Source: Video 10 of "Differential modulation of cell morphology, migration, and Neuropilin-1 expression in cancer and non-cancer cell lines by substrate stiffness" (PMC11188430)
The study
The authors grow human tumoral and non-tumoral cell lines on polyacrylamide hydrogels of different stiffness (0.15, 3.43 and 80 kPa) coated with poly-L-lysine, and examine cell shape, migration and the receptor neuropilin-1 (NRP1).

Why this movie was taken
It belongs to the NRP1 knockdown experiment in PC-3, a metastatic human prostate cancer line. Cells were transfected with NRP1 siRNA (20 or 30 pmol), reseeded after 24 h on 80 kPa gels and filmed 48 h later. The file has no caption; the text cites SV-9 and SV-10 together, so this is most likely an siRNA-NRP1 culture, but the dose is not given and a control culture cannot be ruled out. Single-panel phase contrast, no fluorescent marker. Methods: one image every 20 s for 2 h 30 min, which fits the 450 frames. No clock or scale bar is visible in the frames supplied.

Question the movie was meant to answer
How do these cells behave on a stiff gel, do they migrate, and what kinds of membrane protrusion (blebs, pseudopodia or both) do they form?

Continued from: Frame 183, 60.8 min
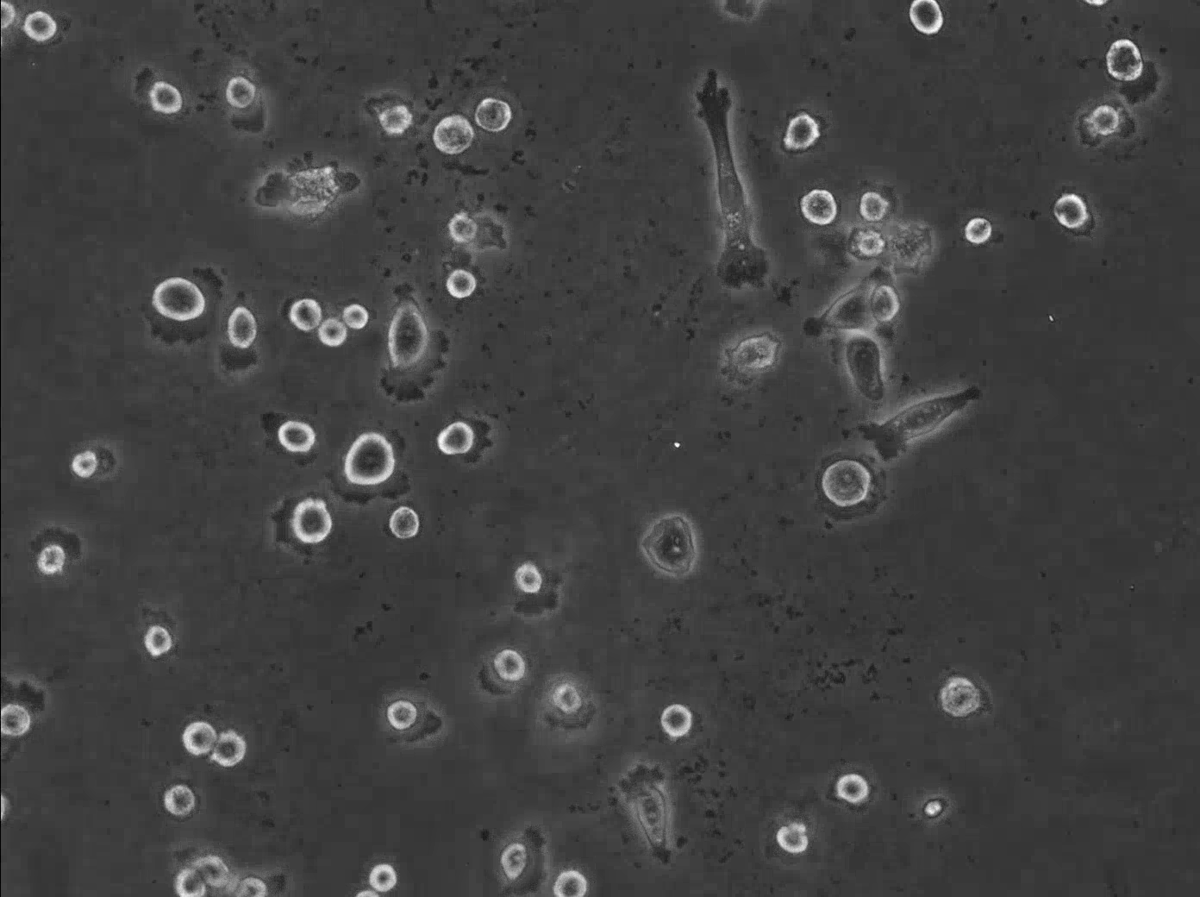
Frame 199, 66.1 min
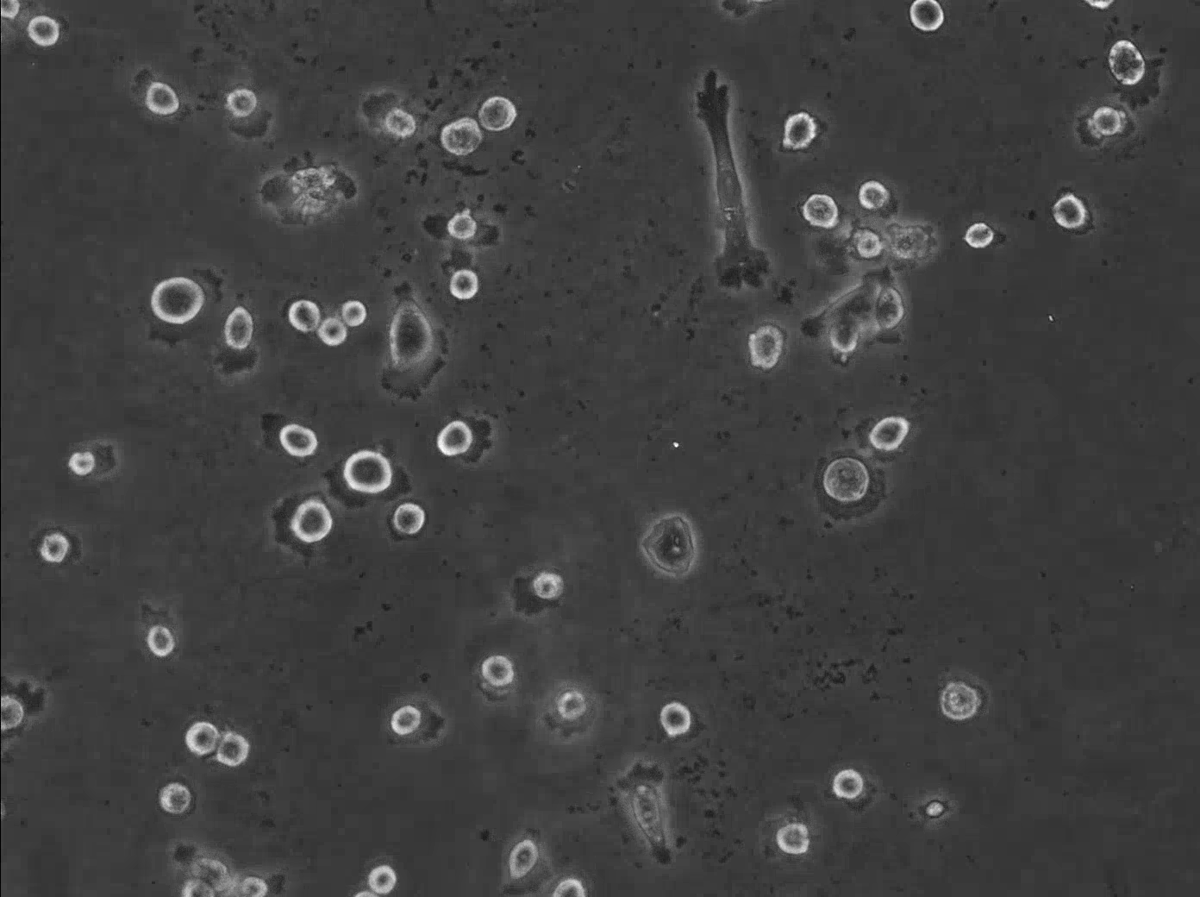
Detachment now dominates near the crowded group, where three well-spread cells contract within about 2 min. The spindle beside the domed, skirted cell stays extended through 62.5 min, but by 63.5 min it is a compact, bright lens lying near its former broad, lobed end. The narrow tip therefore probably failed first, and actomyosin tension pulled the body toward the stronger adhesion. This is quick displacement without crawling.

The elongated cell beneath the flattened pair shortens toward its neighbours, mostly between 61.8 and 62.5 min, suggesting that cell contact held while its free end let go. A small bulge on it at 66.1 min could be a bleb. The ragged cell nearby rounds more gradually. Their near-synchrony may be mechanical or simply coincidence.

Elsewhere, a small cell's body swings around its lamella, and another replaces a one-sided lamella with two opposing ones, so steering remains unstable. The long spindle and the flat angular cell stay anchored.

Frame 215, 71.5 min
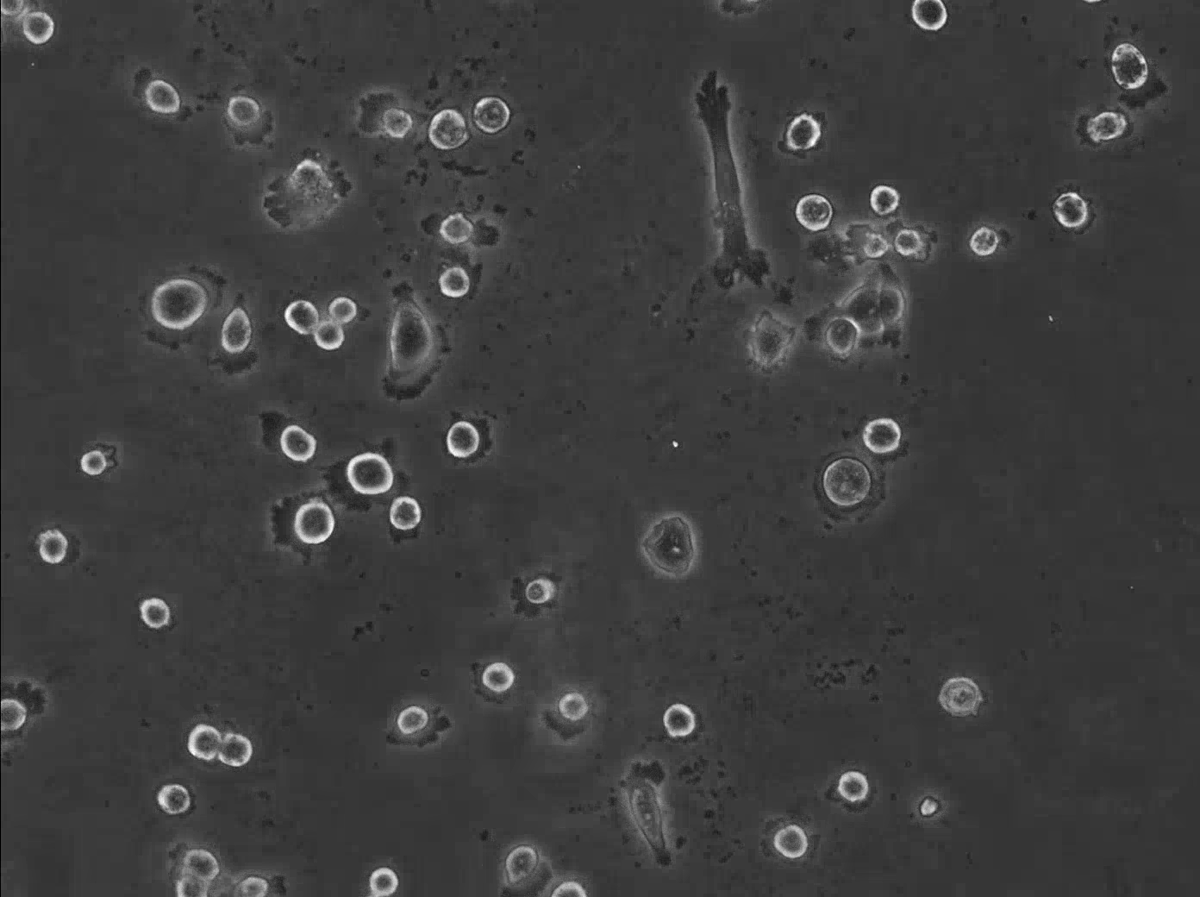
Several cells are reversing their attachment state, so the recent rounding was not lasting detachment for all of them. The cell just below the long spindle, compact at 66.1 min, has a lumpy margin by 67.5 min and then flattens into a ragged, angular sheet. Actin polymerization and new adhesion probably outpaced cortical contraction within minutes. In the crowded group, the flat, lumpy cell does the opposite, gathering a compact body over a persistent fringe, while its neighbour spreads a ragged sheet on the far side.

A small isolated cell gives the clearest displacement: its body moves about 0.9 diameter onto and past its own one-sided lamella, at a nearly steady pace from 67.2 to 71.5 min. The lamella disappears beneath or into it by about 70 min, yet the body keeps going. That pace argues against a sudden recoil and resembles a short crawling step, although no renewed front is seen and weak attachment could also permit drift. Another small cell makes a shorter version of this shift.

The contracted lens becomes nearly round. The bulge on the cell beneath the pair is gone by about 67.5 min, less than 2 min after it appeared; that suits published bleb timing (expansion 10-30 s, retraction 1-2 min, PMC4632591), but it sat where the tip had just withdrawn, so a bead of membrane being pulled in is as likely. The long spindle stays anchored.

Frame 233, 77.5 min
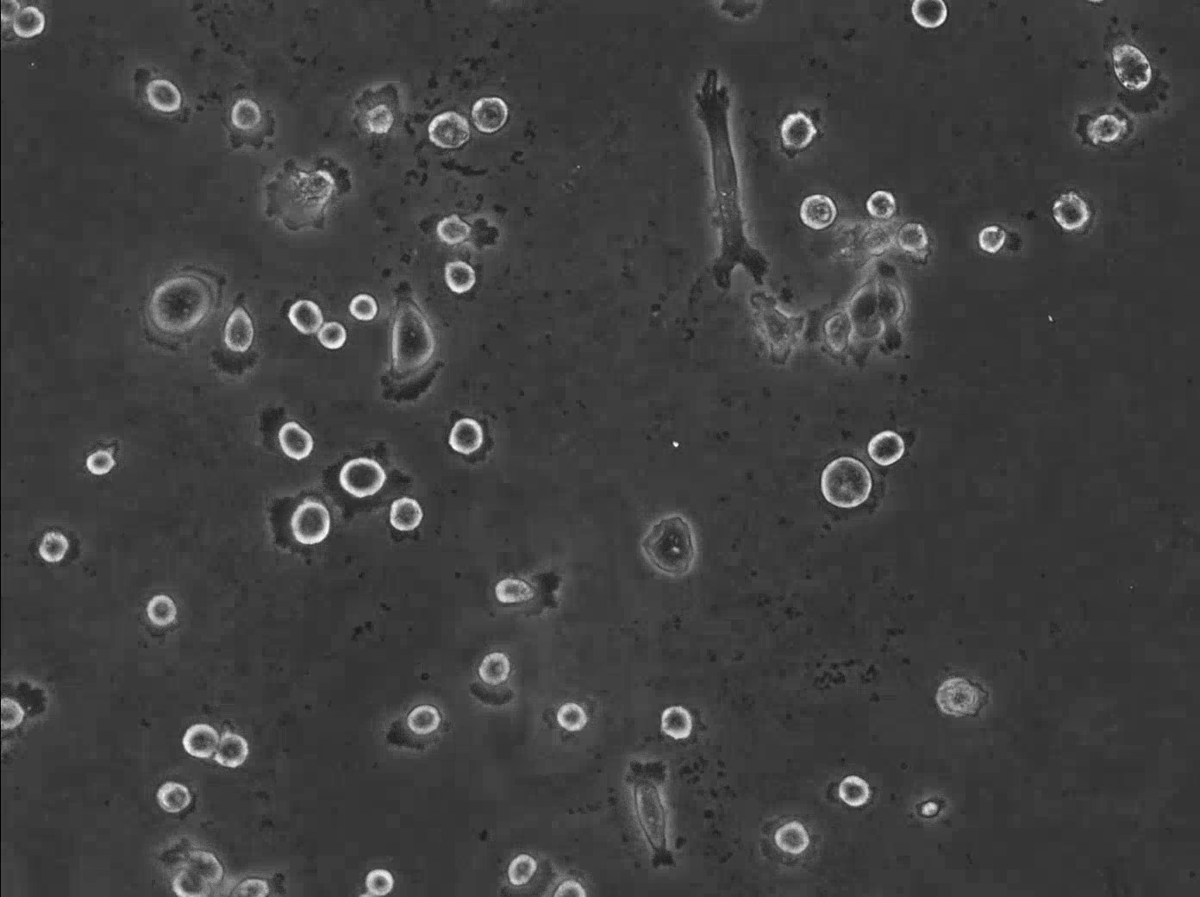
Protrusion and body movement are coming uncoupled: a lamella does not reliably set which way its cell goes. The small cell above the one with a new basal crescent loses its all-round fringe by 74.5 min, keeping lobes on one side. Its body nevertheless moves about one diameter away from them, ending elongated with the lobes trailing, probably because contraction or poorly seen adhesions hold the opposite side. A nearby cell does the reverse, shifting slightly onto its own skirt, which disappears by 74.5 min. One member of the touching trio separates gradually after 74.5 min, showing weak contact.

Respreading continues. The rounded cell beneath the flattened pair loses its halo and extends pointed lobes, mostly after 74.5 min, so its detachment was temporary. The ragged cell below the long spindle reaches toward it, while the large oval cell flattens. Conversely, the domed cell withdraws its skirt. Two tapered cells hold one-sided lamellae with little travel: polarized, but not yet migrating. Blebbing remains unresolved.

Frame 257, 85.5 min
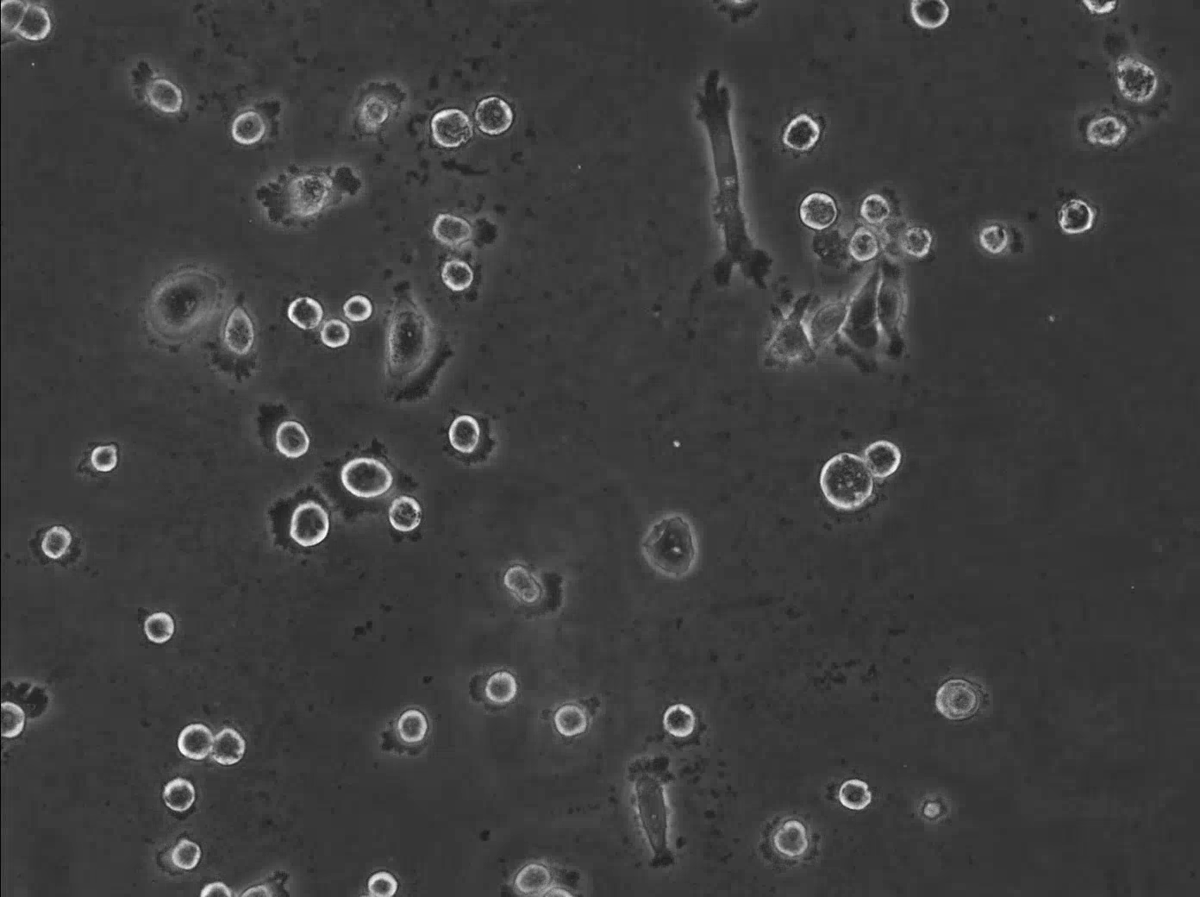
Attachment is again running in opposite directions inside one crowded group. The flat, lumpy cell between the round ones gathers into a compact body, mostly after 81.5 min, leaving a dark remnant of lamella on one side, as though cortical contraction outran its adhesion. Below it, the cells stretch into narrow, pointed, flat shapes, and the ragged cell reaches its neighbour, probably through continued actin-driven spreading.

The small cell with the basal crescent drifts just over half a diameter onto that lamella, faster after 82.9 min, and ends with its fringe to one side. This gradual, lamella-led shift resembles a short crawling step better than recoil does, but the front is again lost. The cell that moved away from its lobes shifts slightly back toward them, so that displacement was not sustained.

The large oval cell flattens as its fan swings around its flank, and the dome beside it flattens too. Grainier interiors appear in many cells together, suggesting a focus change rather than blebbing. The long spindle stays anchored.

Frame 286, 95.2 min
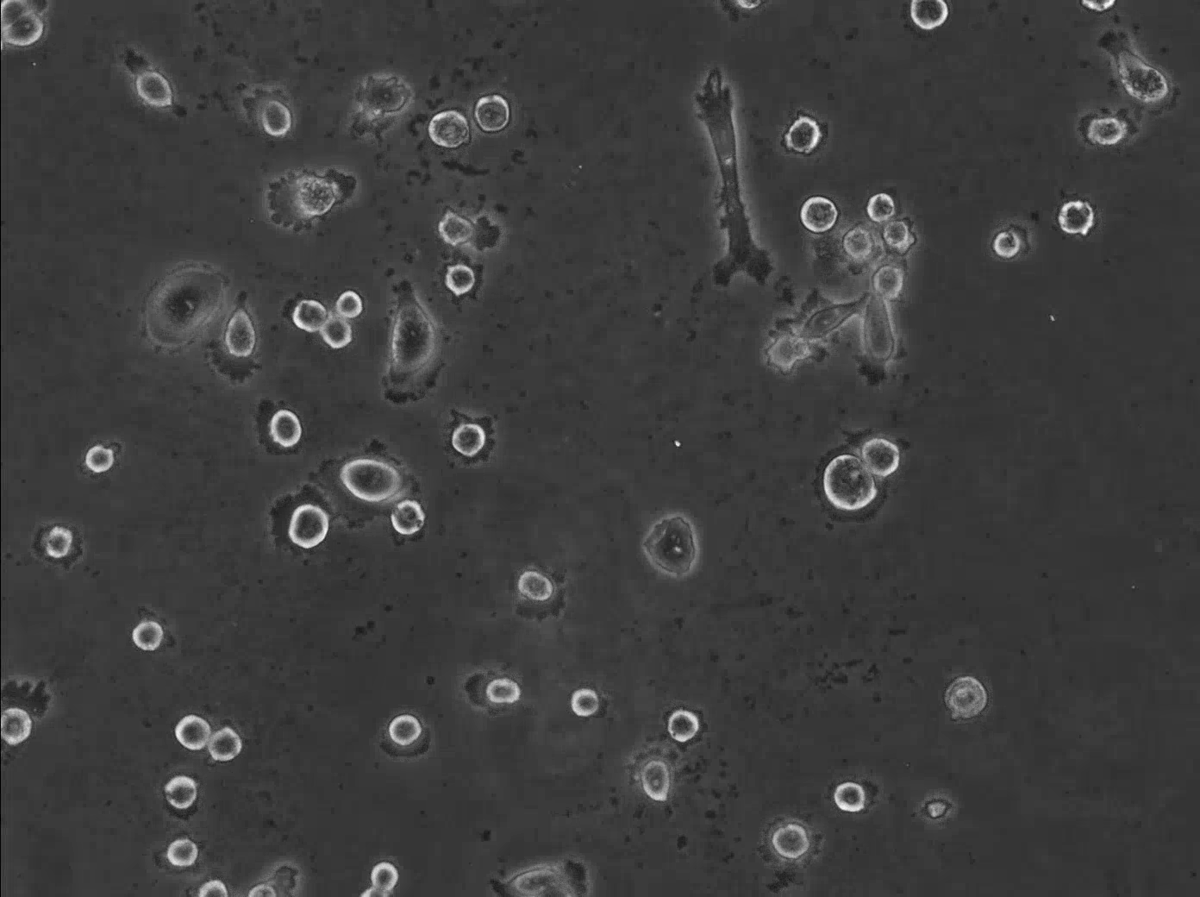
Adhesion failure and crawling-like steps now occur side by side. The lower spread spindle stays extended through 91.9 min, but by 93.5 min it has collapsed toward its broader upper end, so its narrow tip probably let go under actomyosin tension. In the crowded group, one of the flat, pointed cells apparently rounds up between 93.5 and 95.2 min, although overlap obscures which one; the ragged cell below the long spindle compacts too.

The small cell to the left of the petal-topped spreading cell gives stronger evidence of crawling. Its body drifts steadily, by almost one diameter, onto its one-sided lamella, ending with fringe mainly behind it. That pace argues against sudden recoil, but no new front appears. The upper-right candidate elongates, mostly after 91.9 min, while a tapered process holds on behind its shifted body.

The separated trio member regains contact, so that separation was reversible. Knobbly margins on two round cells could be blebs, without a resolved cycle. The long spindle remains anchored.

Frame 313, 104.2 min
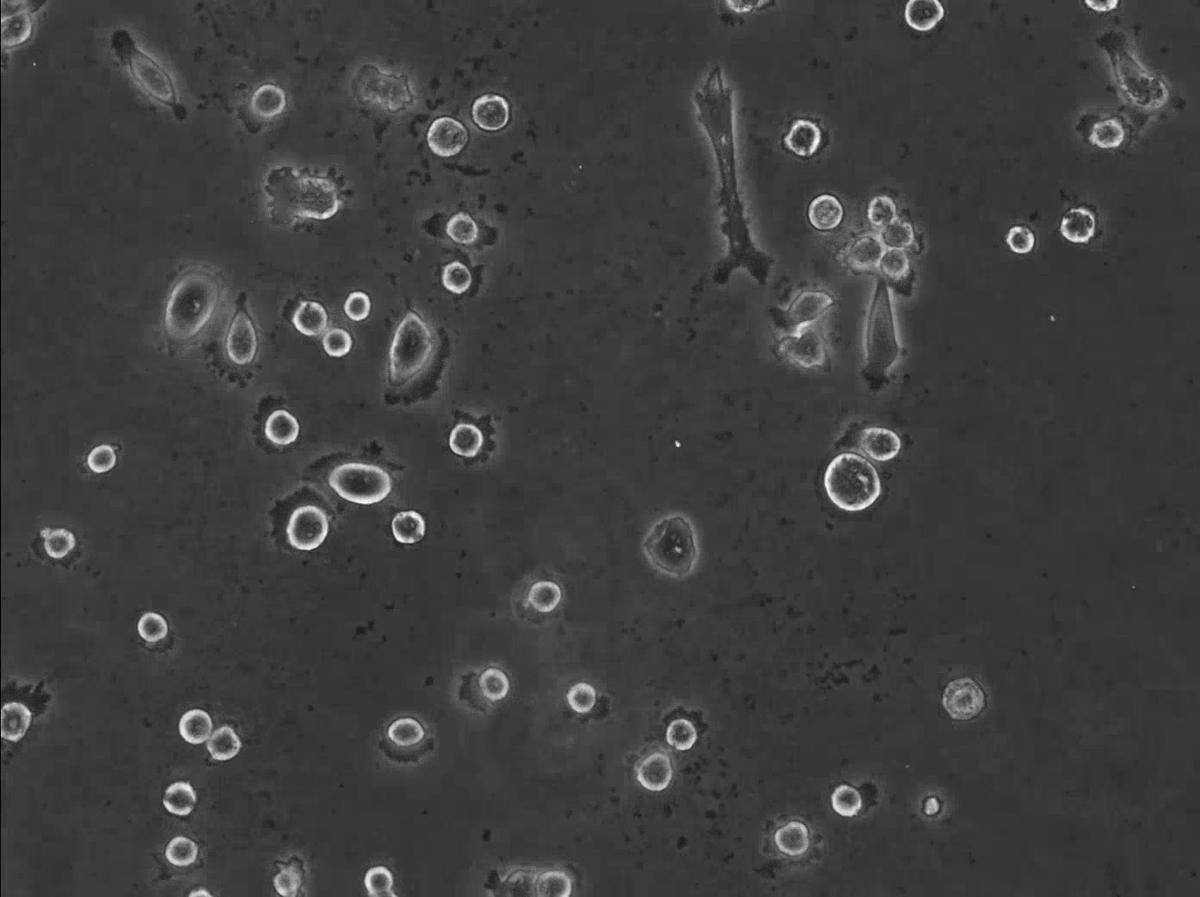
Contraction is winning in the broadest cells, while one smaller cell builds a bipolar hold. The flat oval cell beside the teardrop-shaped one gathers into a smaller, taller body, mostly after 101.2 min, and the large lamellated oval cell follows by 104.2 min, keeping a basal crescent on one flank. Cortical tension probably lifts these bodies while their edges stay attached. In the crowded group, a flat cell keeps its arm toward the pointed spindle through 102.9 min, then loses it by 104.2 min, fitting abrupt failure of that contact.

The tapered cell near the upper-left corner instead lengthens steadily into a spindle with lamellae at both ends, so opposing pull stretches it without clear travel.

A small cell shows why steps cancel: it moves over half a diameter onto its one-sided lamella by 99.6 min, then forms a new lamella opposite and drifts partly back. The touching trio separates again. A knob on one small round cell near the left edge persists for about 5 min, longer than the roughly 2 min of a published bleb cycle (PMC4632591), so it is more likely a lasting appendage or attached fragment than a bleb. The long spindle stays anchored.

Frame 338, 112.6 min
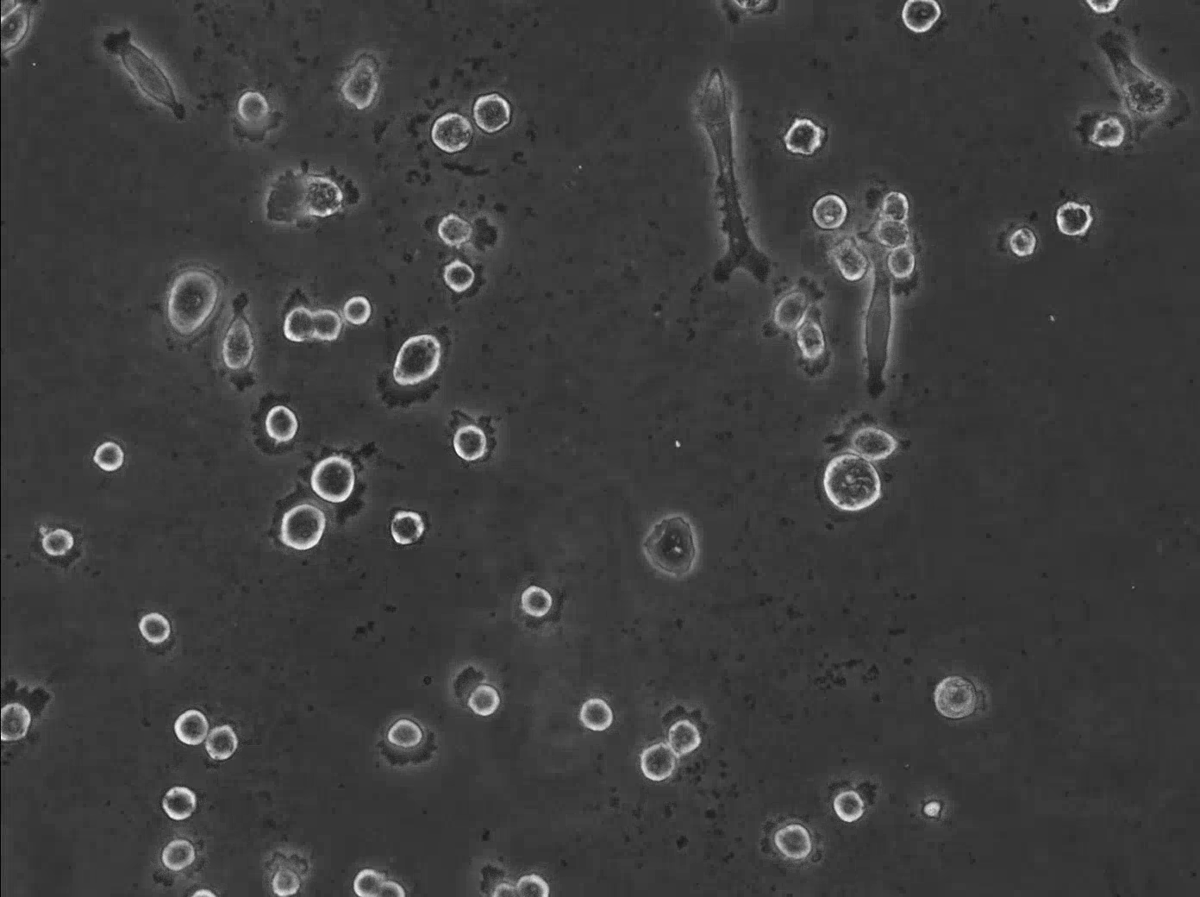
Contraction of the cell bodies continues across the broadest cells, but most keep their basal lamellae, so cortical tension is reshaping them without freeing them. The large lamellated oval cell narrows by 105.6 min, while the elongated dome below rounds by about 108 min with fringe still beneath it. The two flat cells under the long spindle become ovals, and the ragged sheet beside the round pair compacts mainly after 108 min. The granular petal-fringed cell gathers its body toward one side, leaving a lamella behind: polarized, but still barely travelling.

Lower down, a small round cell drifts about three-quarters of a diameter toward its one-sided lamella, mostly after 106.9 min. It keeps moving once that lamella is no longer visible, resembling a short crawl better than recoil, although weak attachment could also permit drift. Its neighbour instead moves away from its lobes. The upper-right candidate flattens opposite its tapered process, a possible new front.

Two trio members draw together from about 108 min. Lumpy margins still show no resolved bleb cycle, and the long spindle stays anchored.

